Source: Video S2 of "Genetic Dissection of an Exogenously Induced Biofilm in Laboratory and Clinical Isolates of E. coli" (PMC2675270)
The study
The authors work with poly-N-acetylglucosamine (PNAG), a polysaccharide found in the matrix of many bacterial biofilms. They collect the secreted form (sPNAG) from the spent medium of csrA-deletion E. coli, apply it to other E. coli cells, and study the genetics of how cells respond.

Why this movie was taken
It is the no-sPNAG control for a companion movie of the same strain with sPNAG. Living wild-type E. coli K-12 MG1655 are filmed in LB medium with no sPNAG added. Single panel, greyscale transmitted light with a relief-like look (probably DIC; the paper says only light microscopy). No fluorescent marker is mentioned. According to the methods, time-lapse was done in an FC81 flow cell apparatus without flow; the text describes viewing cells on a glass slide. One image every 2 min for the first 6 h of the experiment, by the caption; the file holds more frames than this predicts, so time per frame is unsure. No clock or scale bar is visible in the first and last frames.

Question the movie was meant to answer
How do wild-type cells behave over the first hours in LB when no sPNAG is added, in number, position and contact with each other and the surface?

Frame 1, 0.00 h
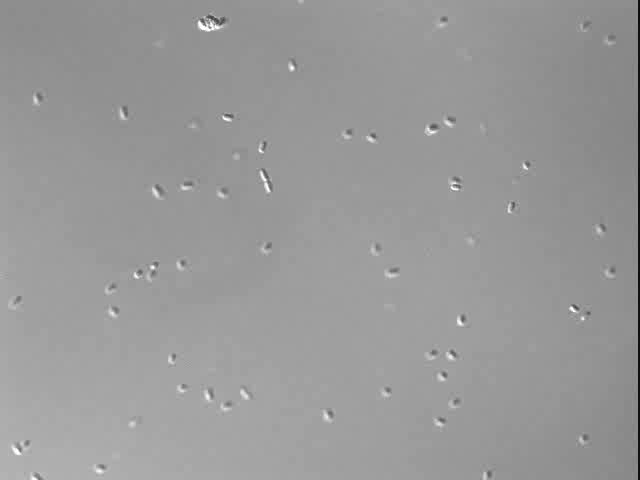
The system is a sparse population of wild-type *E. coli* MG1655 in still LB, next to a surface where each cell can swim, settle, attach or grow. From other work, flagella drive swimming and bring cells to the surface, adhesins such as type 1 fimbriae can hold them there, and the pgaABCD machinery makes and exports PNAG, the matrix polysaccharide. CsrA represses pga expression, so wild-type K-12 cells normally make little PNAG (PMC8151843); deleting csrA lifts that brake, which is why the mutant's medium supplies sPNAG. With none added here, the movie asks what these cells do by themselves, including whether daughters stay together or disperse.

At the start, the population is mostly solitary: roughly sixty short rods, counting the blurred ones, lie well apart, with a few pairs and loose groups and one compact mass that could be a pre-existing clump or debris. Two rods joined end to end with a constriction between them are probably sisters late in division, so at least some cells appear to be in the division cycle. The short shape of most others would fit cells from a dense culture, but tilting could also shorten them. Sharp and blurred cells occupy different depths, so some probably hover above the surface. A single frame cannot separate attached cells from drifting or swimming ones.

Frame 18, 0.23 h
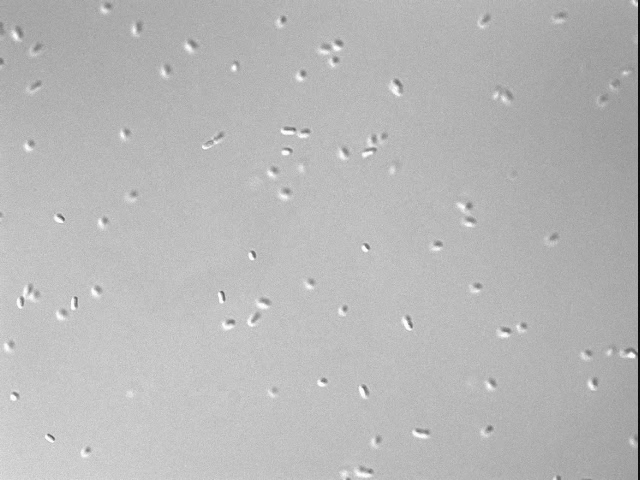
The wild-type cells are not holding fixed places: the population in view turns over wholesale, and no rod from the start can be matched to one now. Flagellar swimming, slow settling and drift in the still medium could all replace cells this way. No common displacement links one arrangement to the next, so a partial shift of the slide does not explain it, though a jump to a wholly new field would look the same. The arrangement changes in two abrupt steps and is frozen in between, even for blurred cells, because each image is simply repeated; the pauses are not cells stuck to the surface.

The original compact mass is gone too, so it was not a lasting anchored cluster in this view. Roughly eighty cells are now visible against about sixty, but with none traceable, arrivals could explain the rise without growth. Some rods are longer, and one end-to-end pair is probably dividing, which hints at growth. Most cells remain single or in loose pairs, with no sign of aggregation.

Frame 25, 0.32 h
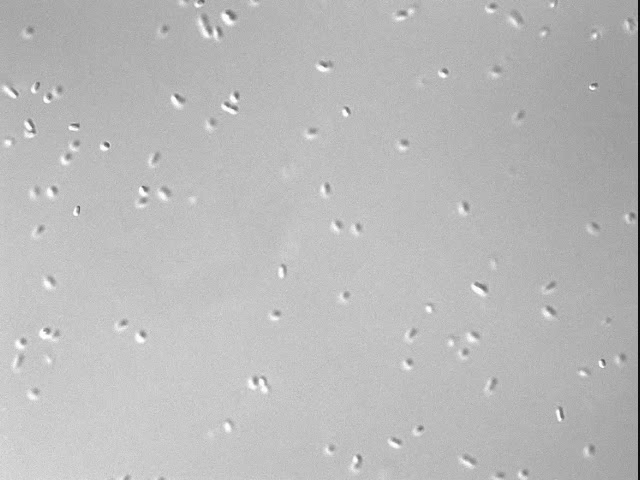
The wild-type cells still form no lasting community here: the population in view is replaced twice more, and no rod or neighbour group can be followed across either step. A small cluster that appears at the field's edge in the first replacement is absent after the second, so, like the original mass, it leaves no anchored aggregate. Swimming or drift in the liquid could do this. The background brightness jumps with each replacement, but exposure alone could cause that, and no common displacement of the cells points to a partly shifted field. The arrangement between the steps is one repeated image, so it is no evidence of attachment.

Roughly ninety cells are now visible, compared with about eighty. Growth in LB may contribute, and several longer rods and paired cells fit elongation or recent division, but uneven density could explain the rise. Most cells remain separate and many are blurred, so some probably sit off the focal plane. This fits little cell-to-cell adhesion without added sPNAG.

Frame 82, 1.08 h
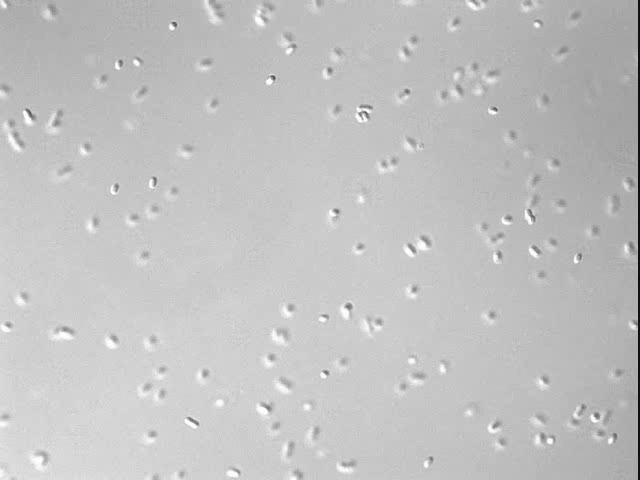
The wild-type population stays dispersed and mobile relative to the view: the cells are rearranged in every new image, and no rod or group persists from one to the next. Small compact clusters turn up near 0.45 and 0.69 h but are gone by the following view, and a new knot of about three or four touching rods is present now. Such knots could be sisters not yet separated, chance contacts or small drifting clumps; none becomes an anchored microcolony here.

Density has risen unevenly, from roughly ninety to about 140 cells, which would fit one doubling in a little over an hour. Growth probably contributes, but cells doubling every 20–30 min, typical of warm LB culture, would have multiplied several-fold if all stayed in view. Lag, cooler conditions, escape into the liquid or the uncertain clock could explain the shortfall. Many cells are now blurred, so much of the population probably lies off the focal plane, fitting weak adhesion without added sPNAG.

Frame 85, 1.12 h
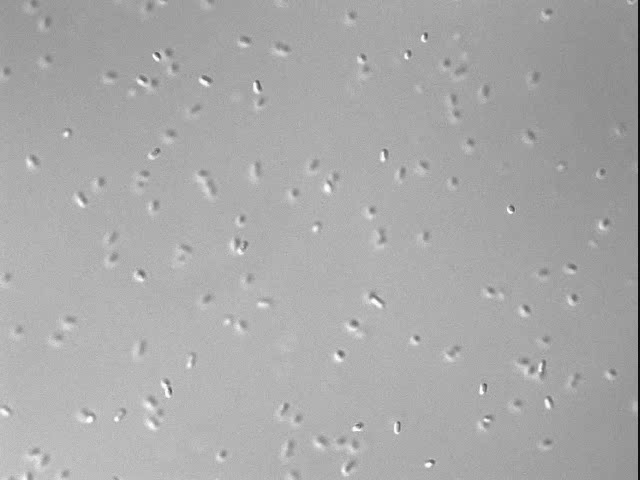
The wild-type population remains dispersed, with no sign of cells held to the surface. The knot of three or four touching rods is gone after one abrupt replacement of the whole population, so it gives no evidence of a growing microcolony; a similar small touching group now lies elsewhere. The preceding pause is one image repeated. New images come about 5 min apart on the nominal clock, or 2 min by the stated schedule. In either time swimming could carry a cell right across the view, and Brownian motion alone could move a free cell several body lengths. Firmly attached cells should have stayed put, yet none can be matched, and no common displacement suggests that the slide itself shifted.

Density is roughly 120 cells, slightly fewer than before, so no growth shows over this step. A sharp end-to-end pair with a waist is probably dividing. In *E. coli* generally, amidases split the shared septal wall; without a sticky matrix, sisters can then drift apart, which would fit the mostly single rods here.

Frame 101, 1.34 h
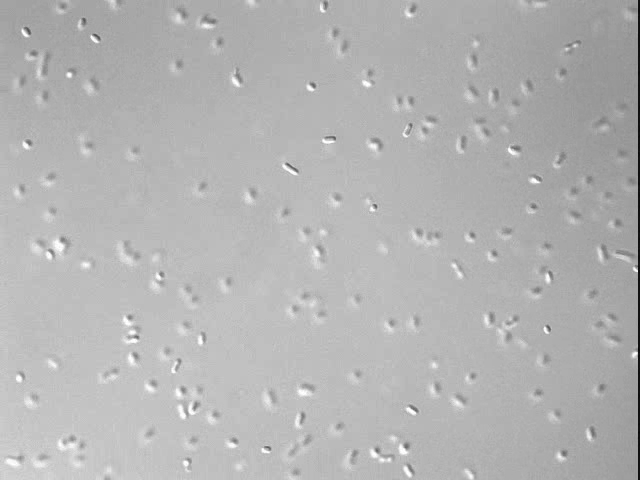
The wild-type cells appear to be multiplying without building anything that lasts. Roughly 160 cells are now in view, against about 120 before. That rise over some 13 min would fit growth in LB, although uneven density between images probably adds to it. Several rods are longer, and a few cells lie end to end, one pair with a clear waist, as expected of cells elongating and dividing. In *E. coli* generally, cells leaving a dense culture first rebuild ribosomes and enlarge, so division lags behind mass growth; a similar lag may have held numbers down earlier.

The population is replaced wholesale twice, with repeated images between. A compact knot and a loose group around a long rod, present at 1.23 h, are gone by 1.30 h. Small touching groups are present again now, probably sisters or chance neighbours. Such contacts recur as density rises, but none persists in view, which fits weak cohesion without added sPNAG.

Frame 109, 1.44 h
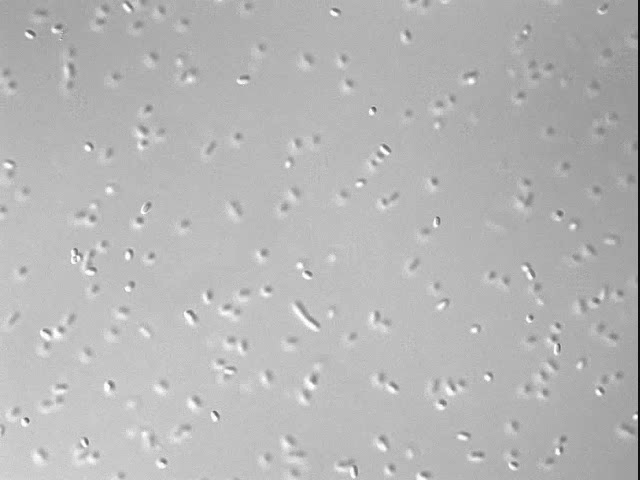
The wild-type cells keep increasing in number without staying together. Roughly 195 are in view, against about 160 some 6 min earlier; that pace would need a doubling time near 20 min, the fast end for *E. coli* in warm LB, so uneven density between images probably adds to growth.

One long, slightly bent rod, two to three times the length of most neighbours, shows no clear waist. It has probably kept elongating without dividing; in *E. coli* generally, DNA damage can cause this when SulA blocks FtsZ ring assembly, though sisters not yet separated could look similar. Most cells are still short, so division appears to be working in the population.

A blurred knot at 1.38 h is absent by 1.44 h, after another complete rearrangement. Small groups are now common, but many mix sharp and blurred rods at different depths, so some are probably overlaps rather than contacts. Cohesion still appears weak.

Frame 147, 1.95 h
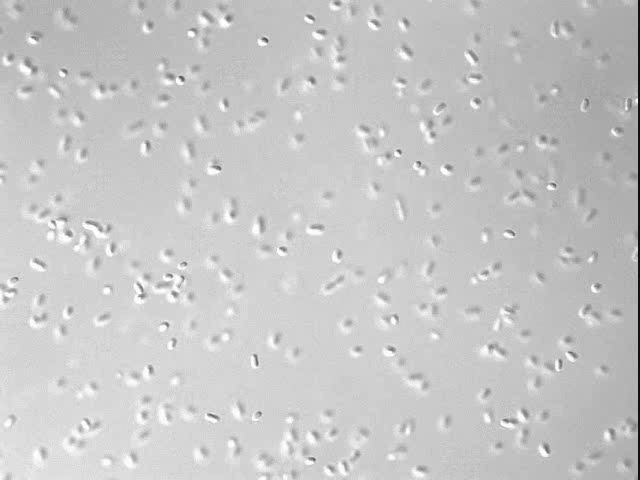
The wild-type population is still growing as mostly free cells, with brief gatherings but no lasting community. Roughly 270 cells are in view, against about 195 half an hour earlier, which would need a doubling time of about an hour. Sustained 20-min doubling would have nearly tripled them, so the earlier fast rise probably owed more to uneven density than to division, unless many daughters now leave the view or the clock is off. An end-to-end pair with a waist suggests that division continues, and another unusually long, curved rod at 1.62 h again suggests occasional delayed separation.

The population is rearranged in every new image. A tight cluster of about ten rods at 1.70 h is gone by 1.78 h, and looser groups of sharp rods are present now. These are larger than sister pairs, so cells may stick weakly; in *E. coli* K-12 generally, phase-variable antigen 43 can clump cells without PNAG (PMC5056481). Crowding or a drifting clump would explain them too. None has persisted in view.

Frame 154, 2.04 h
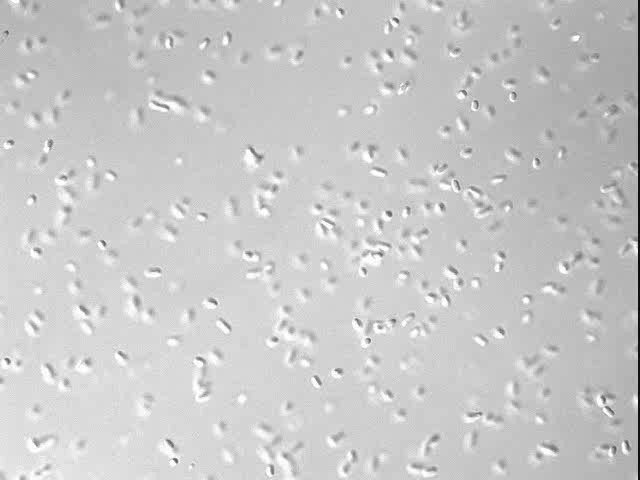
The wild-type cells still do not hold together: the loose groups of sharp rods seen at 1.95 h are gone by 1.98 h, which favours chance neighbours or drifting clumps over founding microcolonies. The population is replaced three times in about five minutes of the nominal clock, with a repeated image between. A new knot of several rods, some apparently touching, lies among loosely crowded cells now; its persistence is untested.

Roughly 290 cells are in view, against about 270, too small a change to show growth over this interval.

Sharp cells include both elongated rods and nearly round profiles, so some are probably tilted or seen end-on rather than lying flat. In *E. coli* generally, reversible attachment is often by a pole and firmer attachment along the side. Free tumbling or brief polar contact would fit these mixed orientations, and the lack of any traceable cell, better than a settled surface layer.

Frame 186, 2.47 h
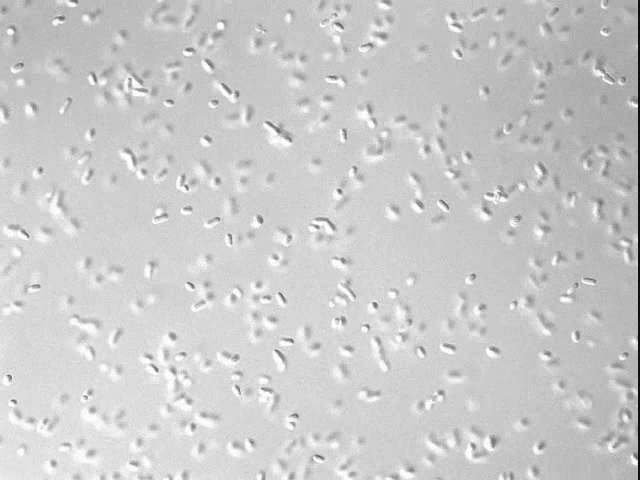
The wild-type cells continue a slow increase while staying mostly separate. Roughly 325 are now in view, against about 290 at 2.04 h. Sixty to 325 cells over the whole movie is about two and a half doublings, close to one per hour if the view is representative and the clock holds. That is slow for warm LB, but would suit growth near room temperature after a lag; loss of daughters into the liquid could also lower the count.

The knot at 2.04 h is gone in the next image, near 2.12 h, and every later step replaces the whole population. A long, curved filament or chain, about five cell lengths long, appears at 2.33 h and is absent by 2.41 h, so incomplete division or separation is probably still occasional. Now a few rods lie side by side or in a bent group, perhaps sisters folded together after division or chance contacts. No lasting microcolony is visible.

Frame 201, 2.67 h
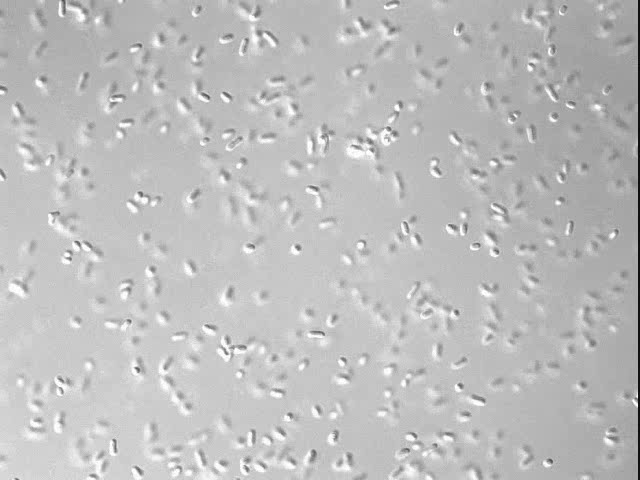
The wild-type cells stay mostly single and unanchored, but one gathering may have lasted longer than usual. The bent group at 2.47 h is gone by 2.51 h, and the population is replaced in each new image. A knot of several bright, overlapping rods then appears at 2.61 h, and a similar one lies in nearly the same place at 2.67 h. Its outline differs and the surrounding cells cannot be matched, so this could be a loose clump turning in place or two chance gatherings. If it is one clump, some cells stick weakly even without added sPNAG. In growing, non-pathogenic *E. coli* generally, antigen 43 is the one surface factor known to drive such clumping (PMC5056481), so it is a likely candidate; one more sighting would be needed to call this a microcolony.

Roughly 350 cells are in view. The hourly doubling suggested earlier would add only about 15% over this interval, too little to separate from uneven density. Short rods in touching pairs and threes are probably recent sisters or chance neighbours.

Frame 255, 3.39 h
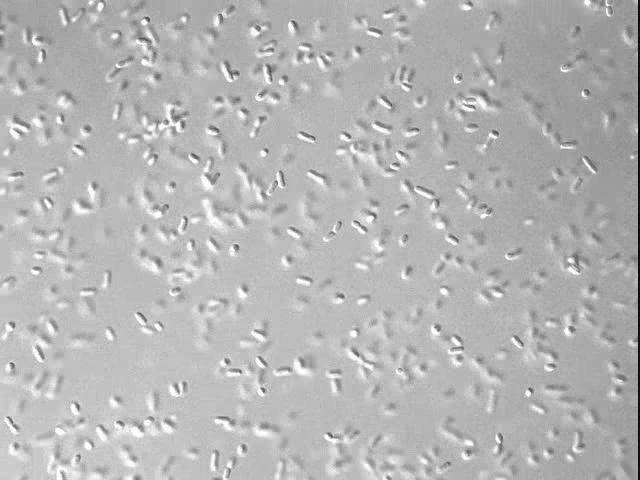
The wild-type cells continue to multiply as a mostly free population, but one loose, weakly cohesive clump now appears to be held in place. The gathering at the site of the 2.67 h knot recurs there in every new image, clearest up to about 3.2 h and loosest at 3.27–3.39 h, when it looks more like crowded than touching rods. Its outline and sharpness change each time and no surrounding rod can be followed, so it is probably a tethered core that gains and loses cells. Because it keeps its place while everything around it is replaced, that replacement is probably real movement of the cells. It does not become a dense, anchored microcolony, as a strongly adhesive matrix might allow.

Roughly 400 cells or slightly more are in view, against about 350. Doubling hourly would give about 575, so growth is slowing, or daughters are leaving into the liquid. Several sharp rods are elongated now, and end-to-end pairs with waists suggest that division continues, with most products ending up apart.

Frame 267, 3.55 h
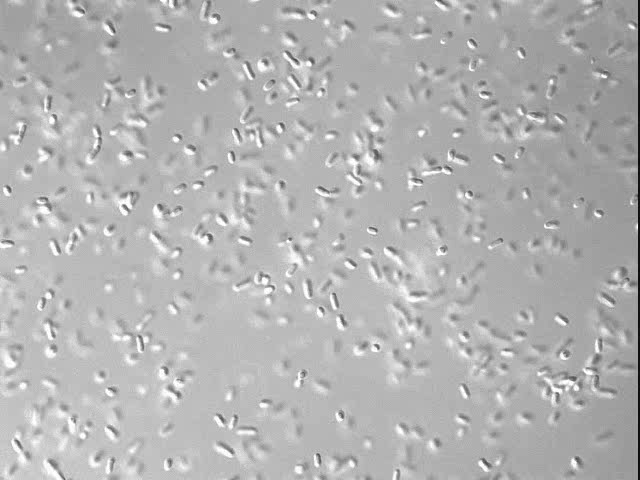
The wild-type cells touch one another more often for a while, and one gathering keeps its place. Branched groups of several touching rods, and a palisade of about eight rods lying nearly side by side, appear at 3.42–3.53 h. Most are gone at 3.55 h, when single cells and pairs again predominate, apart from one branched group of perhaps ten rods beside looser neighbours. In *E. coli* generally, side-by-side packing can arise when sisters fold together after division, or through weak adhesion such as antigen 43, so some real but reversible sticking is plausible without added sPNAG.

The whole population is replaced at each of three steps, with repeated images between, so only groups that recur across a step count as cohesive. The gathering known since 2.67 h does so: it is still at its site as loosely packed, partly blurred rods at 3.42 and 3.50 h, and as a tighter knot at 3.55 h. That supports a weak tether there, while the other groups come and go. Numbers are around 420, too close to the previous count to resolve growth.

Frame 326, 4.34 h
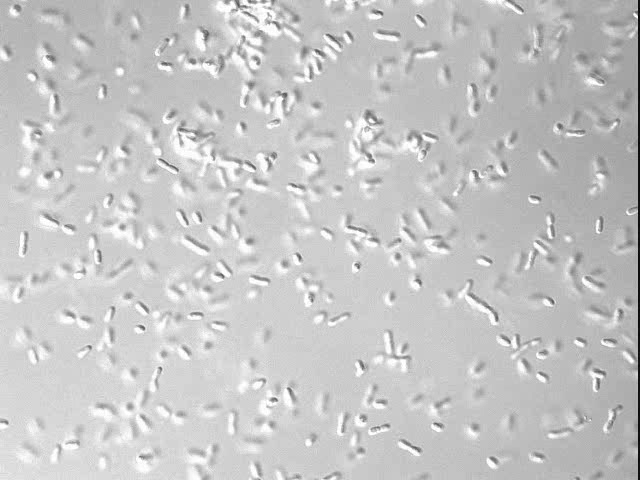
The wild-type cells now show convincing lasting, though loose, association. The gathering held since about 2.6 h stays at almost the same place in every new image to 4.34 h. A second recurs beside it from 3.69 to 4.21 h, but by 4.34 h the nearest candidate lies several cell lengths away. Such a repeated pair is hard to explain by chance crowding or a moved field.

Both gatherings change outline, spreading into strands at 3.82 h and looking compact at 3.96 and 4.21 h, while the surrounding cells turn over. That suggests a weakly tethered core exchanging cells at its rim, perhaps held by antigen 43 or fimbriae. The longer-lived gathering has also become larger and tighter, from several rods at 2.67 h to perhaps ten or more. A larger crowd also appears at the field's edge at the end; its persistence is untested.

Most cells remain outside these groups. Sharp rods are slightly longer than at 3.55 h, and some are waisted, consistent with active growth and division. Yet numbers in view have fallen from about 420 to roughly 350–370, so new cells are probably leaving the view or hidden by overlap.

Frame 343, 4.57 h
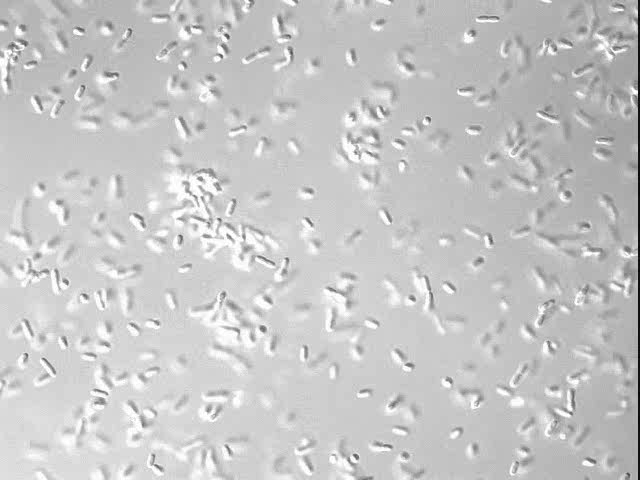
The wild-type cells now gather into larger, loose clumps, which strengthens the case for weak cohesion without added sPNAG. One gathering from 4.34 h reappears at nearly the same place at every step, changing from a strand to a compact knot, while the single cells around it are replaced. A fixed site with changing members fits a weakly anchored core that cells join and leave.

A second, larger body of some tens of rods behaves differently. The crowd at the field's edge at 4.34 h may be the one that appears elsewhere at 4.42 h, as a dense rounded clump at 4.49 h, and as a knot trailing a strand of touching rods now. Because the first gathering stays put, moving the field cannot explain these differences; a clump drifting and deforming, or several clumps passing, could.

Antigen 43, fimbriae or a little native PNAG could supply the adhesion. Most cells remain outside the clumps, and the count, roughly 360, shows no growth since 4.34 h.

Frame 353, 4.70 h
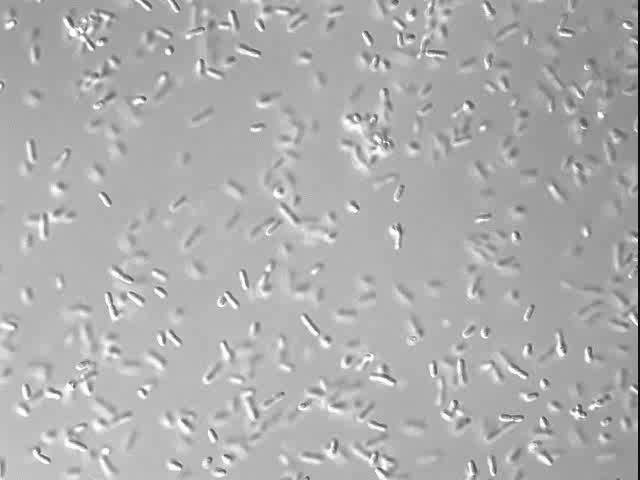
The wild-type cells again show two kinds of loose association: one that keeps its place and one that passes through. The gathering from 4.57 h is near the same site at 4.64 h, as touching rods with a short trailing row, and again at 4.70 h as a compact knot of perhaps ten to fifteen rods, while the cells around it are replaced. That supports a weakly tethered core with exchanging members, although no individual rod can be followed.

The larger clump with its strand is no longer where it was by 4.64 h. A dense group then lies at the field's edge, perhaps the same body drifting, and it too is gone by 4.70 h. Drifting out of view or out of focus, or breaking apart, could each explain the loss; the pause between is a repeated image. The growth in clump size noted at 4.57 h was therefore not sustained in this view.

Single cells and pairs again predominate, and numbers remain roughly 350, so cohesion without added sPNAG still looks weak and local.

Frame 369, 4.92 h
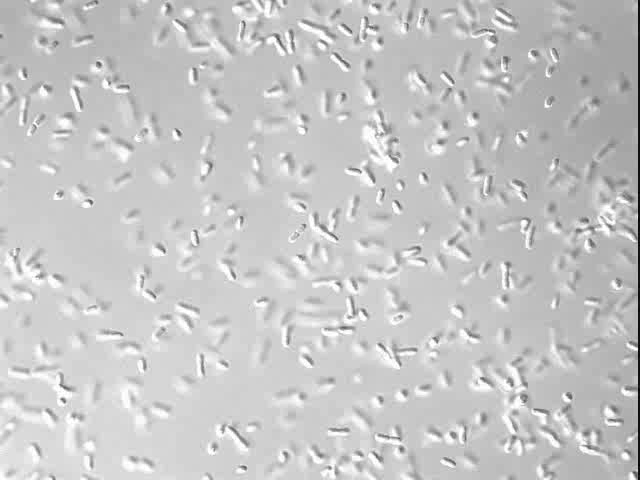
The wild-type cells keep one loose association at the same site while nearly everything around it turns over. The gathering of perhaps ten to fifteen rods at 4.70 h recurs there at 4.77, 4.85 and 4.92 h, changing from an irregular knot to a narrower, elongated cluster. Because it stays put, the replacement of neighbouring cells over this interval is probably real swimming or drift, not a moved field.

The gathering also shows no clear net growth since 4.57 h. Division and arrivals are probably balanced by departures, as expected if antigen 43, fimbriae or a little native PNAG hold cells only weakly.

Other knots are mostly brief: one beside it at 4.77 h is gone by 4.85 h. A clump at the field's edge is near the same place at 4.85 and 4.92 h, so it may be a second tethered site. Singles and pairs still predominate, at roughly 385 cells.

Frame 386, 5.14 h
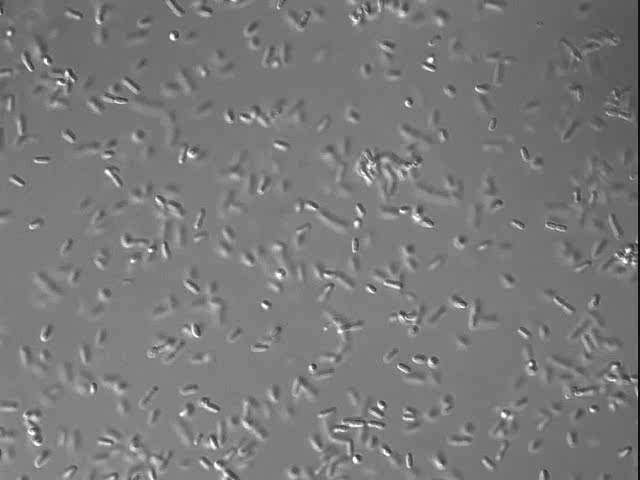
The wild-type cells keep their one tethered association while a larger, looser one comes and goes. The gathering from 4.92 h recurs near the same site in each new image, as a compact wedge at 5.00 h and now as a knot with a side row of touching rods, shifted by about two cell lengths, while the free cells around it are replaced. That fits a weakly held core that gains and loses cells at its rim, perhaps on a loosening tether.

A clump of some tens of rods appears elsewhere at 5.00 h and is still there, with a changed outline, at 5.06 h, but is gone by 5.14 h. Cells there cohered briefly, perhaps through antigen 43 or fimbriae; drift, dispersal or a change of focus with the darker image could explain the loss.

The edge clump of 4.92 h is not evident at 5.00 or 5.06 h, and the knot near that edge now is displaced, so whether it is the same body is unclear. Singles and pairs still predominate, at roughly 350–375 cells.

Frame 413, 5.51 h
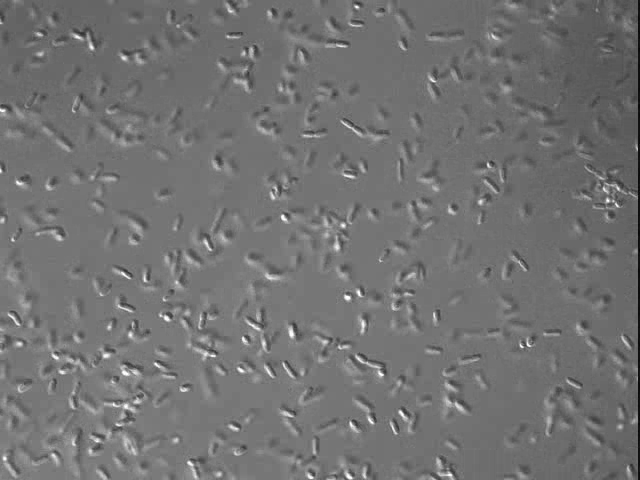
The wild-type cells lose their longest-lived gathering while another, near the field's edge, persists. The gathering that had kept its site for about two and a half hours of the nominal clock is absent in the first new image after 5.14 h, near 5.22 h, and does not return. It may have detached, dispersed or left focus. A weak tether that can fail fits better than a maturing microcolony; in other K-12 cultures, antigen 43 clumps of motile cells also disperse after a couple of hours (PMC5056481).

The edge knot recurs in every new image, shifting back and forth and then several cell lengths along the edge, while the free cells turn over. By 5.45 h it is a spiky cluster of perhaps ten to fifteen rods, several radiating outward. They may be held by one end, with antigen 43 or fimbriae as candidate adhesins. This clump drifts rather than holding a fixed spot.

Loose crowding also appears elsewhere from 5.39 h, but singles and pairs still predominate, at roughly 390 cells.

